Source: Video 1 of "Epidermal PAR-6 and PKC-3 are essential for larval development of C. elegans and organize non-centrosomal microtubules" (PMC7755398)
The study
The authors use auxin-inducible degradation to remove the polarity proteins PAR-6, PKC-3 or PAR-3 from living larvae, in all tissues or only in the intestine or epidermis, and examine what each protein does after hatching.

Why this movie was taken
It is part of the tests of whether PAR-6 and PKC-3 depend on each other for their localization. The animal expresses TIR1 only in the intestine, and 1 mM auxin is added to trigger degradation of degron-tagged PAR-6. PKC-3 carries no degron. Left panel: PAR-6::AID::GFP, in greyscale. Middle panel: PKC-3 tagged with mCherry, same field, in greyscale. Both proteins are normally enriched at the apical (luminal) membrane of the intestine. The authors note that mCherry-tagged proteins tend to aggregate. Right panel: a graph drawn as the movie plays, relative apical intensity against time (green PAR-6, purple PKC-3). The printed clock (mm:ss) runs from 00:00 to 40:00; about 18 distinct images. Scale bar 10 µm.

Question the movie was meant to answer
What happens to apical PAR-6 and to apical PKC-3 over time after auxin is added, and how do the two compare?

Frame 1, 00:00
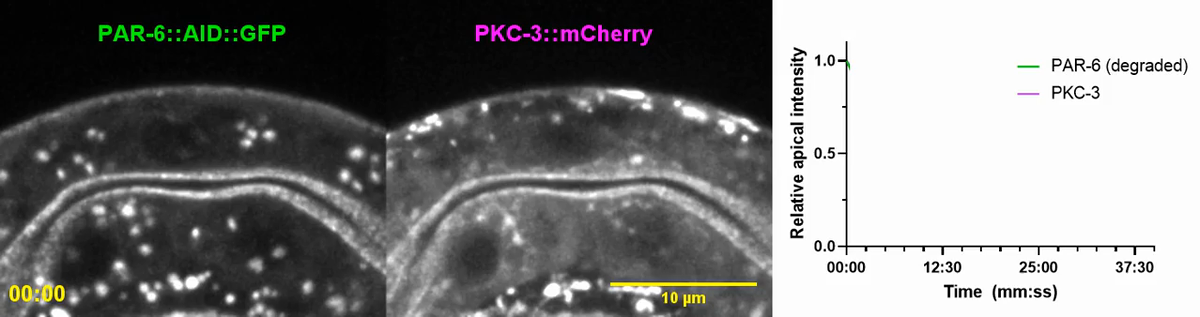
The intestinal cells are polarized: facing cells enclose the gut lumen, the thin dark gap between two bright lines, and each line is an apical membrane carrying microvilli. PAR-6 and PKC-3 are both concentrated there, with far less in the cytoplasm. From other work, PAR-6 is an adaptor that binds the kinase PKC-3 through their PB1 domains and links it to partners such as CDC-42, so the two often act as one apical module.

The experiment removes one partner acutely. With auxin, TIR1, the substrate-recognition subunit of an SCF ubiquitin ligase, binds the degron on PAR-6 and sends it to the proteasome. PKC-3 has no degron, so any loss from the apical membrane would be an indirect consequence of losing PAR-6. TIR1 is confined to the intestine, so PAR-6 in other tissues, probably including the faint line at the body edge, should be spared.

At 00:00 the system looks intact: PAR-6 and PKC-3 trace the same two membranes continuously, and the PAR-6 plot starts near 1.0. The bright PAR-6-channel spots in the cytoplasm are probably autofluorescent gut granules, and many of the PKC-3-channel clumps are probably mCherry aggregates, so the apical lines are the signal to follow. The round dark area in one cell is probably its nucleus, which excludes PKC-3.

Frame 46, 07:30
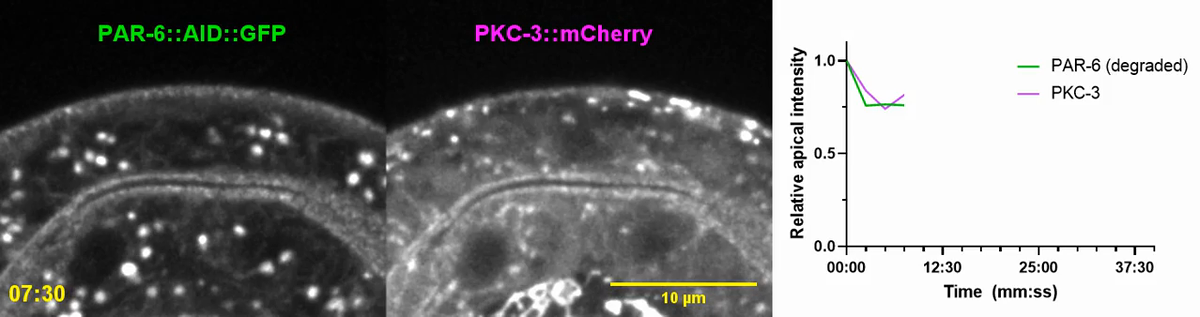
The gut cells are still polarized, but PAR-6 and PKC-3 are already leaving the apical membrane together. In the plot, PAR-6 drops to about 0.76 in 2.5 minutes and then holds, while PKC-3 dips to about 0.74 by 5 minutes and recovers to roughly 0.8. The membranes themselves show no such pause: in the central stretch, where both apical lines stay distinct, each protein's excess over the neighbouring cytoplasm falls at every time point, to roughly 0.6 of its start for PAR-6 and 0.55 for PKC-3. Continuous proteolysis of PAR-6, with PKC-3 losing its anchorage as PAR-6 goes, would produce this. PAR-6 at the body edge has not dimmed, so general bleaching of GFP is an unlikely cause.

Cytoplasmic PKC-3 has meanwhile risen by about 15%, which would lift the apical reading and may explain the apparent recovery. The focal plane has shifted somewhat: the flanking membranes look broad and speckled, as if cut obliquely, and a probable nucleus that was faint at the start is clearer, so part of the dimming may be optical. About three-quarters of the granules in the PAR-6 channel now also show in the PKC-3 channel, as autofluorescence would.

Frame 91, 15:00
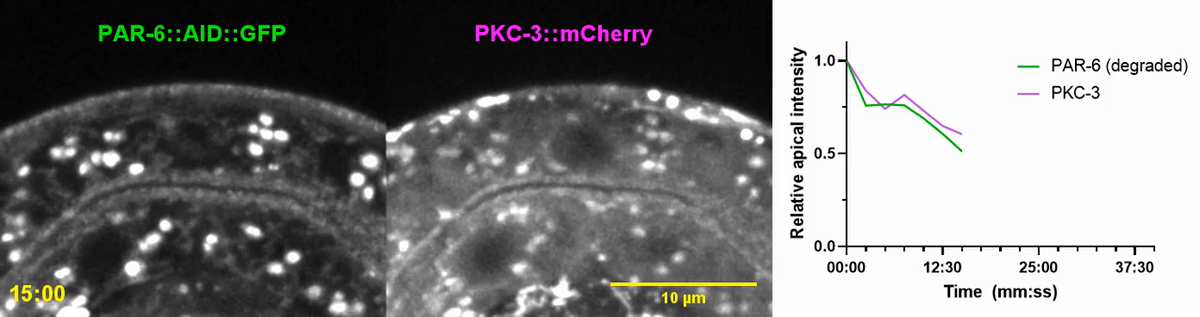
PAR-6 is being cleared steadily from the apical membrane, and PKC-3 is leaving at the same pace. The PAR-6 plot now falls from about 0.76 to 0.51 in 7.5 minutes, and PKC-3 from about 0.81 to 0.60. Measured against the neighbouring cytoplasm, both bands have sunk to roughly 0.35 to 0.5 of their starting excess, continuing the decline that was already under way by 02:30. PAR-6 at the body edge is unchanged, which argues against bleaching and fits TIR1 acting only in the gut.

PKC-3 has no degron, so its parallel fall suggests that it needs PAR-6 to stay apical. Its cytoplasm is now about 20% brighter than at the start while the apical band dims, so the kinase is probably being released rather than destroyed at this stage. The higher PKC-3 curve then says less about retention at the membrane than about this cytoplasmic pool lying beside it. Most gut granules that can be followed have also brightened in both channels, and with PAR-6 steady at the body edge, display scaling is not the likely reason. The lumen stays narrow and continuous, so losing half or more of apical PAR-6 has not visibly disrupted the gut's architecture.

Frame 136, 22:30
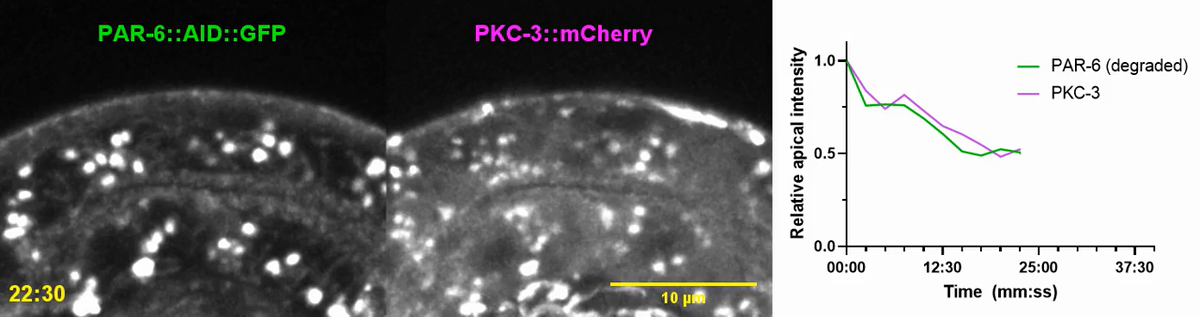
PAR-6 keeps leaving the apical membrane although its plotted curve has stalled. The plot hovers between about 0.49 and 0.52, yet PAR-6's excess over the neighbouring cytoplasm shrinks further, to roughly a fifth of its start. PKC-3's excess falls below a tenth, and it now marks the lumen mostly as a dark gap in a grey cell, while its curve drops from 0.60 to about 0.48 by 20:00 and then reads about 0.52. The plateau is therefore probably a floor set by cytoplasm and background rather than half of the protein remaining.

In the plot PKC-3 reaches 0.5 about 3 minutes after PAR-6, but this need not be a delay in release. Once the cytoplasm is allowed for, PKC-3 falls at least as fast as PAR-6, as expected if it comes off the membrane as soon as its partner is lost. Its starting cytoplasm was about 40% as bright as its apical band, against about 20% for PAR-6, and has since brightened, so its curve has the higher floor. A focus shift at 22:30 dims even the body edge and rearranges the granules, so that single point is weak. The lumen remains narrow, so gut architecture still tolerates this depletion.

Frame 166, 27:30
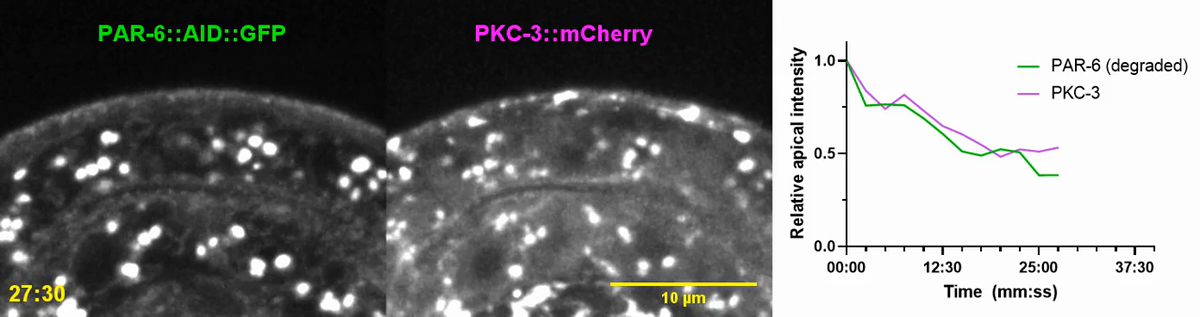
The two curves separate, but the apical membranes change little in this interval. The plotted PAR-6 value steps from about 0.51 to 0.38 at 25:00 and holds, whereas PKC-3 stays between 0.51 and 0.53. The PAR-6 band itself shows no matching step: its excess over the neighbouring cytoplasm was already near a fifth of its start at 22:30 and is about the same at 27:30. The step may therefore owe more to the focus change around 22:30, or to where the measurement was placed, than to a burst of degradation. PAR-6 at the body edge has regained most of the brightness lost at 22:30, which fits a change of focus.

The gap need not mean that PKC-3 stays anchored without PAR-6. Its cytoplasm is still slightly brighter than at the start, around darker probable nuclei, so released kinase next to the membrane keeps the apical reading up, while degraded PAR-6 leaves no such pool. A faint PKC-3 line does edge part of the lumen at 27:30, so a small apical remnant is possible, although bright granules crowd the same place. The lumen remains narrow and continuous.

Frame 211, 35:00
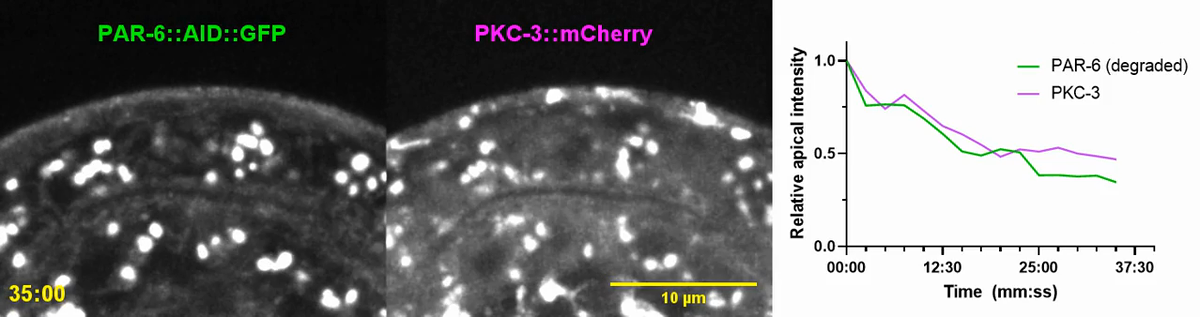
The gut cells change only slowly now, because little apical signal is left to lose. PAR-6 holds near 0.38 until 32:30, then slips to about 0.35, while PKC-3 drifts from about 0.53 to 0.47. The PKC-3 cytoplasm dims by a similar fraction over the same minutes, so its downward drift probably reflects the cytoplasmic pool, through slow bleaching or loss of kinase, more than further release from the membrane.

The faint PKC-3 line beside the lumen, my possible apical remnant, persists in part until 32:30 but is hardly visible at 35:00, when PKC-3 next to the lumen is almost as dim as the cytoplasm. A very weak PAR-6 band, about one and a half times its surroundings, is still there. Little kinase therefore seems to stay anchored, and dispersed PKC-3 remains the main reason its curve sits above that of PAR-6, though a focus change could hide a weak band. Gut granules are much brighter than at the start in both channels.

PAR-6 at the body edge remains close to its starting level, consistent with gut-restricted degradation. The lumen is still narrow and continuous, so the existing architecture outlasts most of the apical PAR-6 and PKC-3 on this timescale.

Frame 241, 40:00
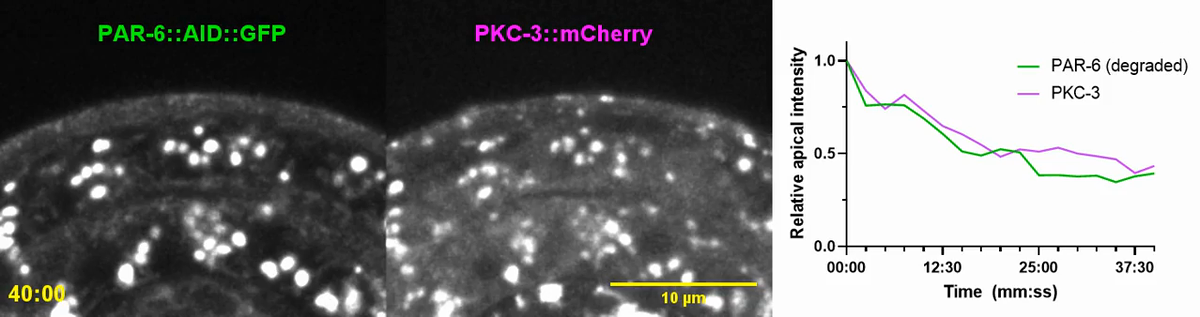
Neither PAR-6 nor PKC-3 now forms a clear apical band in the gut cells, and the lumen runs as a faint dark gap through cytoplasm. PAR-6 reads about 0.35, 0.38 and 0.39, while PKC-3 dips from 0.47 to 0.40 and returns to 0.43. These small rises are not evidence of recovery. At 40:00 the granules in both channels have rearranged and PAR-6 at the body edge, steady until 37:30, suddenly looks about a quarter dimmer, so the focal plane has shifted. Both curves probably rest largely on cytoplasmic and background signal, which is why the gap between them has nearly closed as the PKC-3 cytoplasm fades.

Overall, degrading PAR-6 removes most resolvable PKC-3 from the apical membrane within about 25 minutes, with no lag that can be seen once the cytoplasm is allowed for, so PKC-3 probably needs PAR-6 to stay there. The early rise in cytoplasmic PKC-3 favours release over destruction. That pool has since drifted back to about its starting level or slightly below, so later bleaching or turnover of freed kinase cannot be excluded. Steady PAR-6 at the body edge makes bleaching a poor explanation for the PAR-6 loss, but a no-auxin control is still needed for PKC-3, and the reverse dependence needs PKC-3 degradation.

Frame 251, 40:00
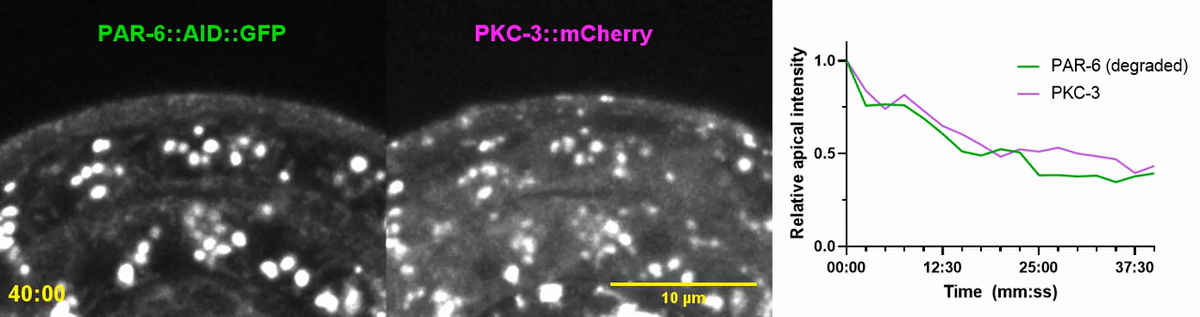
The gut cells show no further change, because the clock still reads 40:00 and both proteins and both curves are identical to the previous frame. This is the final time point held on screen, so its stillness is not evidence that PAR-6 and PKC-3 have reached a steady level.

Recording stops with apical PAR-6 near 0.39 and PKC-3 near 0.43. Slow loss could continue, although these values are probably already mostly cytoplasmic signal and background. The main conclusion stands: in this animal, apical PKC-3 fell alongside PAR-6 although only PAR-6 carries the degron, so PKC-3 probably depends on PAR-6 to stay at the membrane.

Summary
Gut cells hold PAR-6 and PKC-3 together at the apical membranes facing the lumen. From other work, the adaptor PAR-6 binds the kinase PKC-3 directly. Here, auxin with gut-expressed TIR1 targets only PAR-6 to the proteasome. At 00:00 both proteins line the lumen continuously. The PAR-6 plot pauses near 0.76 from 02:30 to 07:30 and near 0.5 from 15:00 to 22:30, but the bands themselves do not: their excess over neighbouring cytoplasm falls continuously, to roughly 0.55 to 0.6 of the start at 07:30 for both, about 0.35 to 0.5 at 15:00, and at 22:30 about 0.2 for PAR-6 and below 0.1 for PKC-3. After that little changes at the membrane, although the PAR-6 plot steps to 0.38 at 25:00. A faint PKC-3 line beside the lumen at 27:30 is hardly visible by 35:00. At 40:00 PAR-6 reads about 0.39 and PKC-3 0.43, and neither forms a clear band. Cytoplasmic PKC-3 rises about 20% by 10:00 to 15:00 and later drifts back, so the kinase is probably released first, then slowly lost or bleached. PAR-6 at the body edge stays almost steady until 37:30, apart from a dip with a focus shift at 22:30, as expected for gut-restricted degradation.

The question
Apical PAR-6 and apical PKC-3 both decline by more than half over 40 minutes, with similar timing. In the plot PKC-3 sits slightly above PAR-6 for most of the movie, but this is probably not a delay: against local cytoplasm PKC-3 falls at least as fast, and its brighter cytoplasm gives its curve a higher floor. The 00:00, 15:00 and 35:00 frames show it best: two sharp apical bands, then weak ones, then almost none. For this animal the joint loss is clear. Steady PAR-6 at the body edge argues against GFP bleaching, but focus shifts occur, notably at 22:30 and 40:00, and only a no-auxin control would exclude bleaching of mCherry. PKC-3 lacks a degron, so dependence on PAR-6 is the likely explanation. The reverse dependence is untested here; in the embryonic intestine the two are reported to localize interdependently (PMC8245128).

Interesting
1. Gut granules brighten in both channels: many that can be followed roughly double in the PAR-6 channel, and from 07:30 most of those seen there also appear in the PKC-3 channel, far more than by chance; at 00:00 the overlap was weak. PAR-6 at the body edge and the gut cytoplasm show no such rise, so display scaling is not the likely cause. Autofluorescence may be rising, perhaps from light or stress, or mCherry may be collecting in lysosome-related granules; some red fluorescent tags are cleaved off and accumulate in lysosomes (PMC10085801). This weakens my earlier reading of many clumps as aggregates. The brightening is fairly certain, the cause is not. Test: untagged animals, and *glo-1* mutants, which are defective in gut-granule formation (PMC6268011).

2. The lumen's dark gap stays continuous through 35:00, narrowing only from about 0.7 to 0.55 µm by 02:30 and then holding, although only a short stretch is clear at 40:00. Junctions and microvilli may outlast PAR-6 and PKC-3. In embryos, losing them opens gaps in the growing gut, whereas they seem dispensable once it is built (PMC8245128). Moderately sure, for this timescale only. Test: image DLG-1 and ERM-1 during prolonged depletion.

3. The PAR-6 plot falls in steps that its bands do not share, so the steps probably come from focus and from cytoplasm included in the measurement rather than from pools of differing accessibility. Moderate confidence. Test: z-stacks with local background subtraction, and more animals.

